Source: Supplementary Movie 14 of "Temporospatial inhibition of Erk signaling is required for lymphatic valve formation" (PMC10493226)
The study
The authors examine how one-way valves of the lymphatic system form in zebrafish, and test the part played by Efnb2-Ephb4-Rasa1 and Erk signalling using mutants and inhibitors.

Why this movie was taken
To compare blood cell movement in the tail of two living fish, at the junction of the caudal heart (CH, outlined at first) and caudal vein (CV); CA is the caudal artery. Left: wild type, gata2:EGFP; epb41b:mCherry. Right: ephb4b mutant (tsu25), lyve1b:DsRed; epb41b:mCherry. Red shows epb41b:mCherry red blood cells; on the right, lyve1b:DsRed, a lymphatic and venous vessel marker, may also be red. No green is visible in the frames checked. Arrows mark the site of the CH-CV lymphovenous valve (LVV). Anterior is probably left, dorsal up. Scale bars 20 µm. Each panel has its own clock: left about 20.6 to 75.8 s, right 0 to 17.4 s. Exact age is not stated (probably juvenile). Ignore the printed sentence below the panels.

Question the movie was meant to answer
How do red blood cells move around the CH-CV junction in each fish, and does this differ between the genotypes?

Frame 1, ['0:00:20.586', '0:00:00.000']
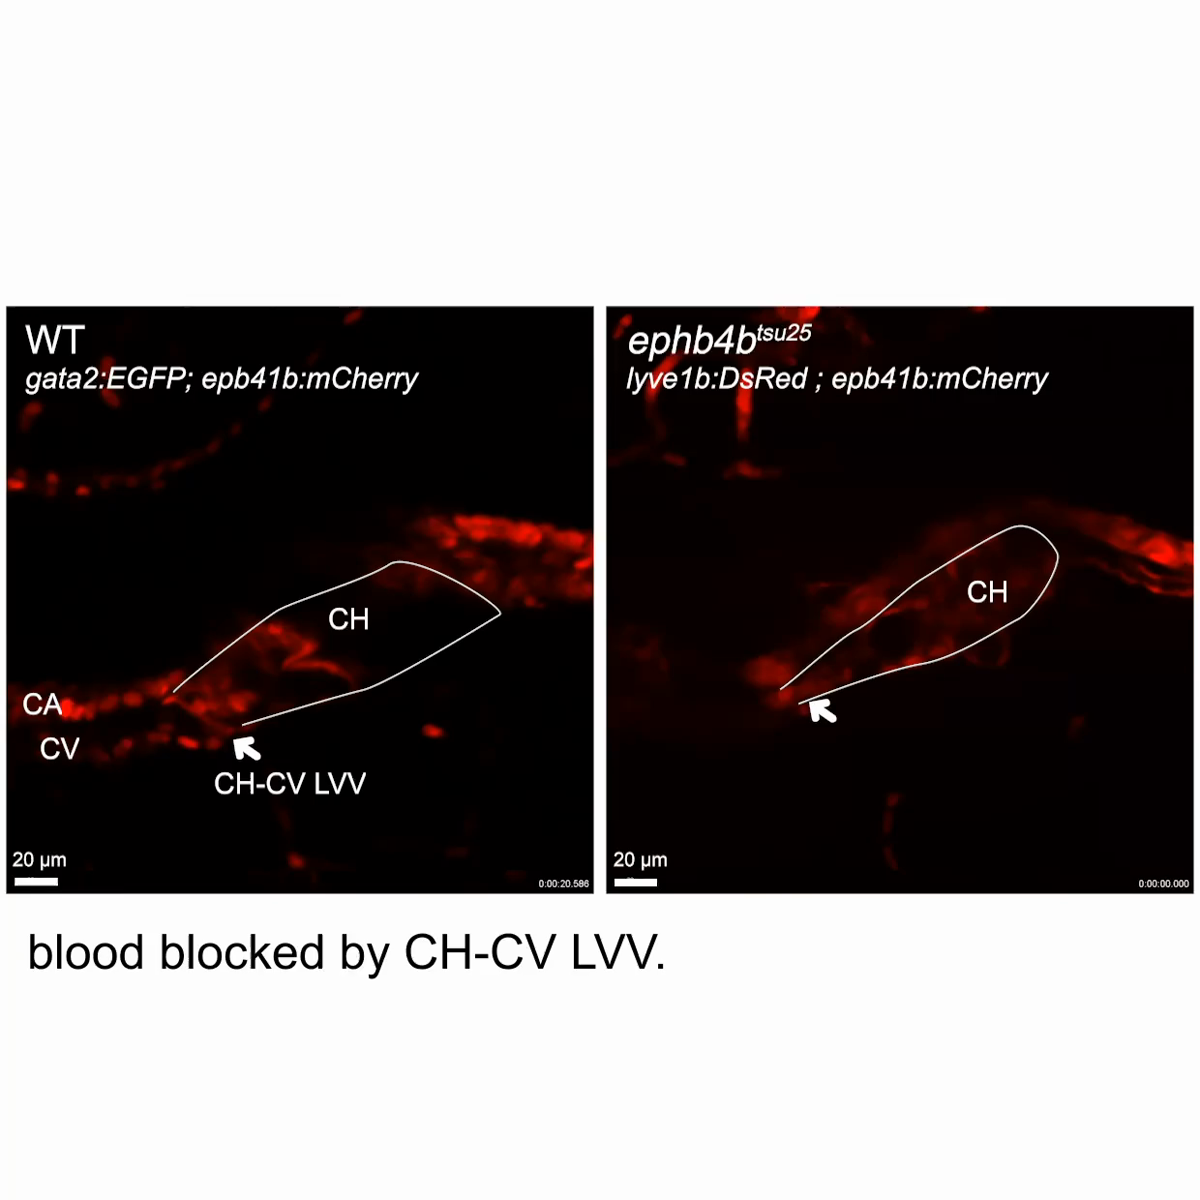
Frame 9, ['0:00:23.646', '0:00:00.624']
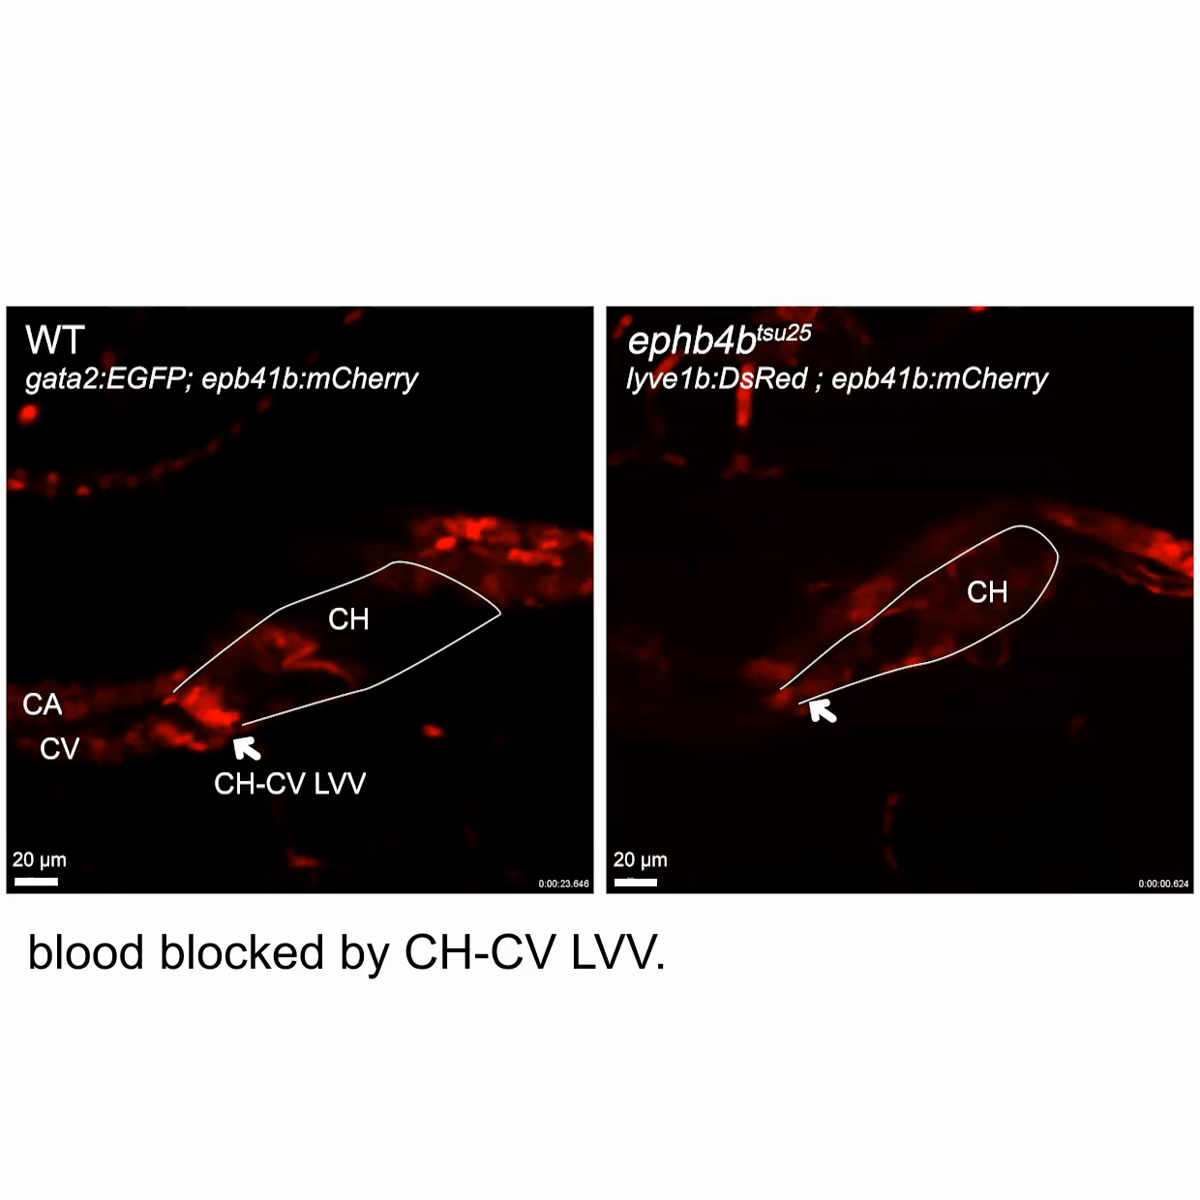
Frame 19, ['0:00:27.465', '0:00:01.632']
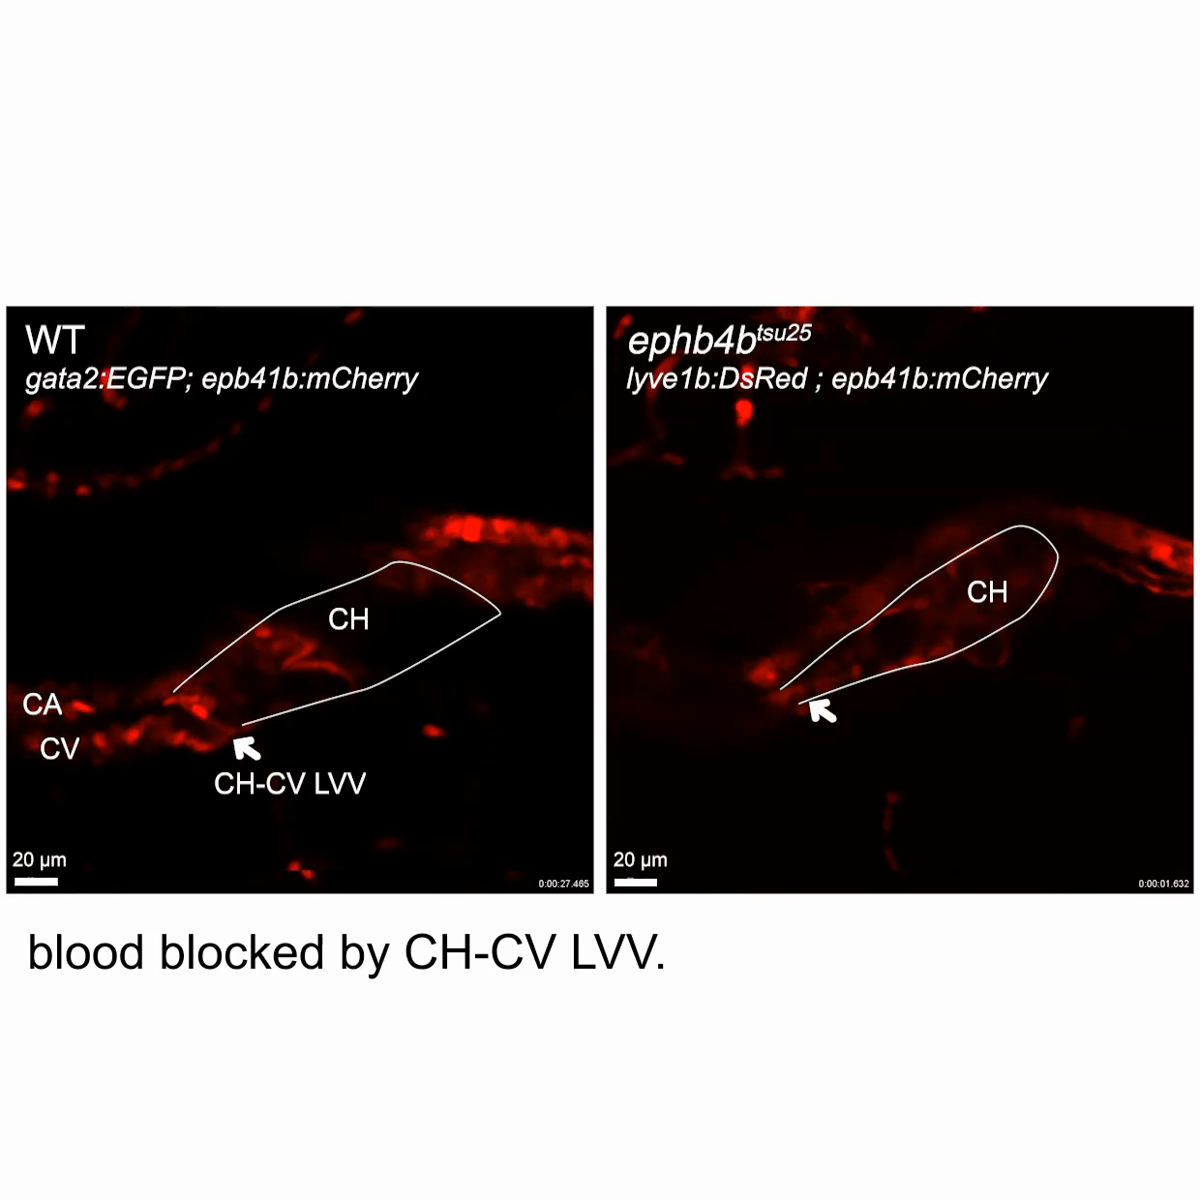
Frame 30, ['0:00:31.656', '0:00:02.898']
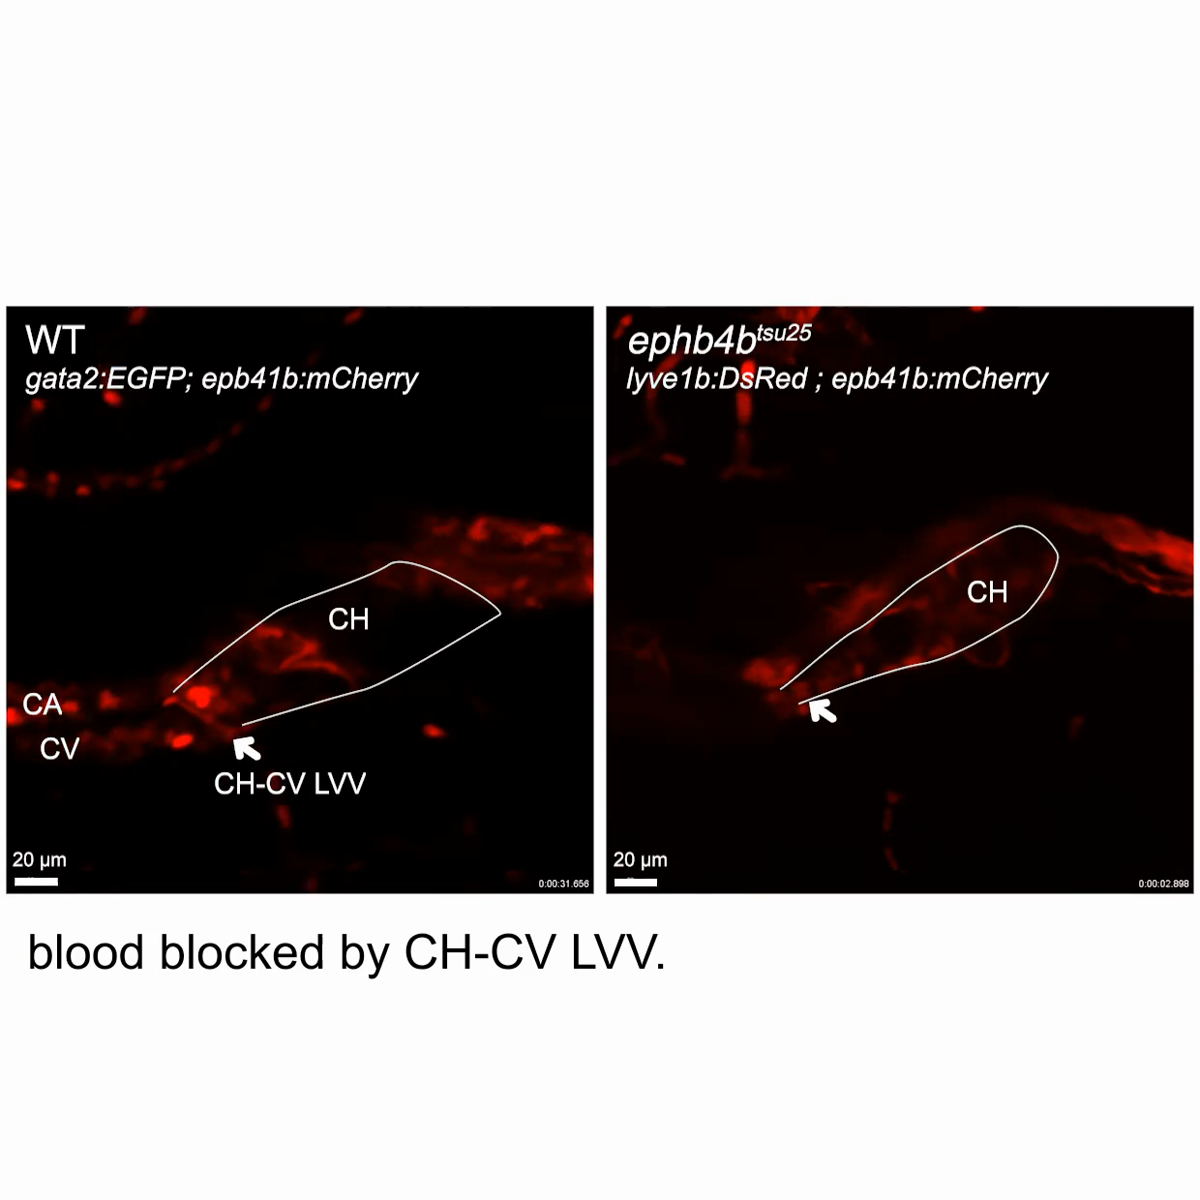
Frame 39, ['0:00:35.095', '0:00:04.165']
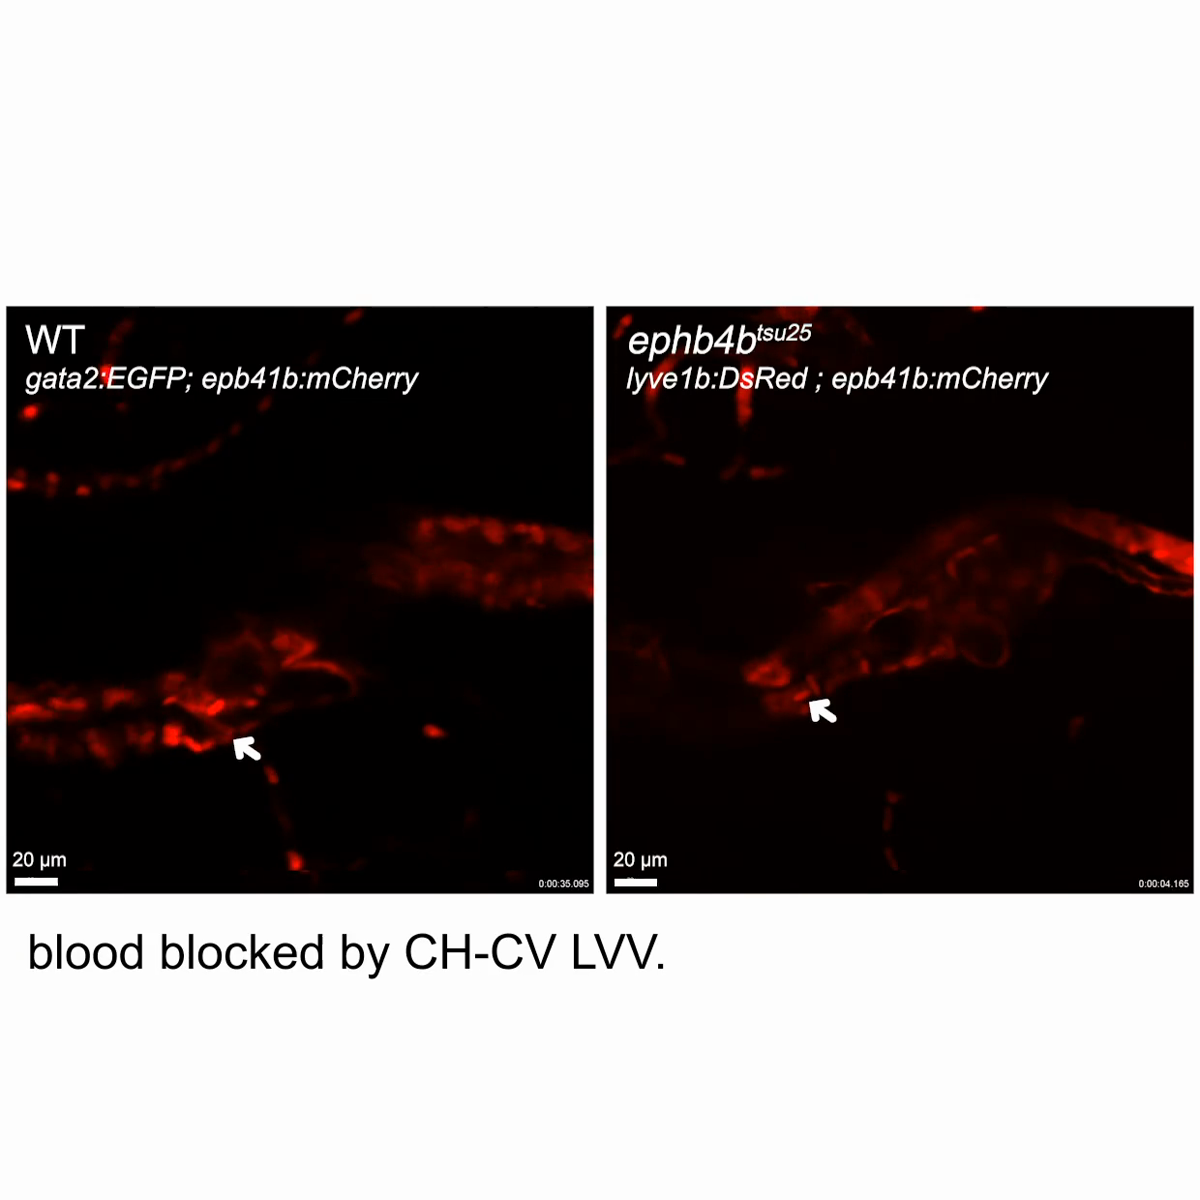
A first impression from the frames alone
A recurring spot on the dorsal edge of the inner fold may be a small inlet feeding the front compartment. Seen: a bright epb41b:mCherry spot appears and fades repeatedly at the same place above the streaks (clearest around frames 5, 42, 49-59 and 87-88). Separate cells leave the streak region toward the valve, yet the chamber behind the streaks stays dark throughout. Cells coming up through the whole chamber would be expected to show behind the streaks at least once, unless they travel out of plane. Inference: blood may enter the front compartment through a local opening near this spot, with plasma or lymph filling the rest. The cell could instead be caught in a pocket or pass in an overlapping vessel.

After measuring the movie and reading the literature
Cells pausing beside an inner caudal heart valve
In one wild-type fish, red blood cells stop repeatedly in a small recess of the caudal heart, but no cell was followed from there into the front compartment, whereas some cells were seen entering the cleft of a nearby valve-like fold from behind.

The limits come first. This is one fish in one optical plane. No cell was followed from the spot into the front compartment (0 of 9 spot runs), and none unambiguously all the way from behind the fold to the pool at the caudal-vein valve (0 of 7 cleft events). The z-stack or marked-cell test that would decide cannot be run here, and the image of Supplementary Fig. 10, the figure for this experiment, could not be opened.

The caudal heart is a small pump in the fish tail that empties into the caudal vein through a one-way valve. The first reader saw a spot that lit up above curved streaks and suggested a private inlet there, because the chamber behind looked empty.

The spot is real. Red cells occupy a small dorsal recess in nine runs, 78 of 146 frames. They shift by up to about 13 µm; in three of nine runs they are traced arriving from the streak side, and in two they drift back.

The empty-chamber premise fails, narrowly. In three of seven cleft events a faint cell is seen just behind the fold before it enters (frames 22-24, 76-80, 134-139). In the other four nothing is resolved behind. Beyond the inner lip, two cells at frames 35-45 and one at 85-94 were followed to the pool. Movies 8 and 9 show a folded internal valve of similar shape and place, labelled by the authors. That the red streaks are those leaflets is inference.

The spot moves and stops with the pool (rank correlation 0.72, shift-null 95% 0.15) and with blood approaching from behind (0.80), not with the caudal artery (-0.17). So an unrelated vessel is unlikely. That it is a dead-end recess beside the valve is my reading, untested.

Several measurements go against that reading. Spot brightness drops across the seven cleft events (p 0.033, exploratory). It leads the lip signal by eight frames (0.49, no null), although this method missed the passage visible by eye. One spot cell vanished just before a cell appeared in the cleft. A shared heart beat could give all of these, but a link between spot and cleft is not excluded. The stalk and wall near the apex carried no cell.

The nearest paper is the source itself, which states the route from tail lymphatics through the caudal heart and describes the internal valves. What remains is a small addition: cells resting in a recess beside that fold in one fish. A dorsal lymphatic tributary, suggested by anatomy in other fish, stays open at about 10%.

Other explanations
(1) Local inlet at the spot (first reader), about 15%. FOR: spot brightness falls across 7 cleft events (25.3; shift-null 95% 21.6; p 0.033, exploratory); a spot cell vanishes at 66-67 just before one shows in the cleft at 68; spot intensity leads the lip by 8 frames with rank correlation 0.49 and the cleft by 5-6 frames with 0.38 (no null run; the method missed the visible cleft-to-lip passage). AGAINST: 0 of 9 runs has a cell followed from spot to pool; spot to exit is at most 0.19; the stalk and wall by the apex carry no cell (maximum minus median 2.5-7.6, spot 156.6). 
(2) Recess is part of the upstream space, its cells entering the cleft out of plane, about 15%. FOR: the same hints as in (1), and 4 of 7 cleft cells have no seen origin. AGAINST: no connection seen. 
(3) Unrelated overlapping vessel, about 8%. FOR: in another fish a lyve1b-positive lumen touches this corner. AGAINST: synchrony with the pool, not the artery. 
(4) Direct passage from recess through the faint line to the front compartment, small: signal on that line rises by 29.2 at (274,665) but only 7.6 at (265,652); the first point is close to the lip, so ordinary lip cells can explain it. 
(5) Display or compression artefact, under 1%.

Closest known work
PMC10493226 (opened): nearest. Same: the route tail lymphatics to CH to CV, and internal CH valves. Left as new: a recess where cells repeatedly rest beside that fold, and single cells seen entering its cleft, in one fish. PMC9299638 (opened at matching passages): two-leaflet zebrafish lymphatic and lymphovenous valves in the face; the passages read have nothing on the caudal heart or cells resting beside leaflets. PMC6650476 and PMC11939515 (not opened, search openings only): simulated lymphatic leaflet valves; aortic sinus vortices. Four searches gave no paper on red cells pausing in a caudal-heart pocket; they cover open-access titles and abstracts only.

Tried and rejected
Spot as source of cells leaving the fold: event-triggered drop (p 0.033, exploratory) and lagged correlation (up to 0.49 with the lip, 0.38 with the cleft, 0.19 with the exit) give hints for it, not proof. The lagged correlation failed its positive control, since cleft-to-lip, seen by eye, reached only 0.09 at positive lags, so neither its hits nor its nulls carry much weight. Spot as part of the artery or lower fork: no correlation. Cells along the anterior dorsal wall to the apex: none seen, with the spot as positive control. Two scripts failed (a check module, a check memory) and were rerun.

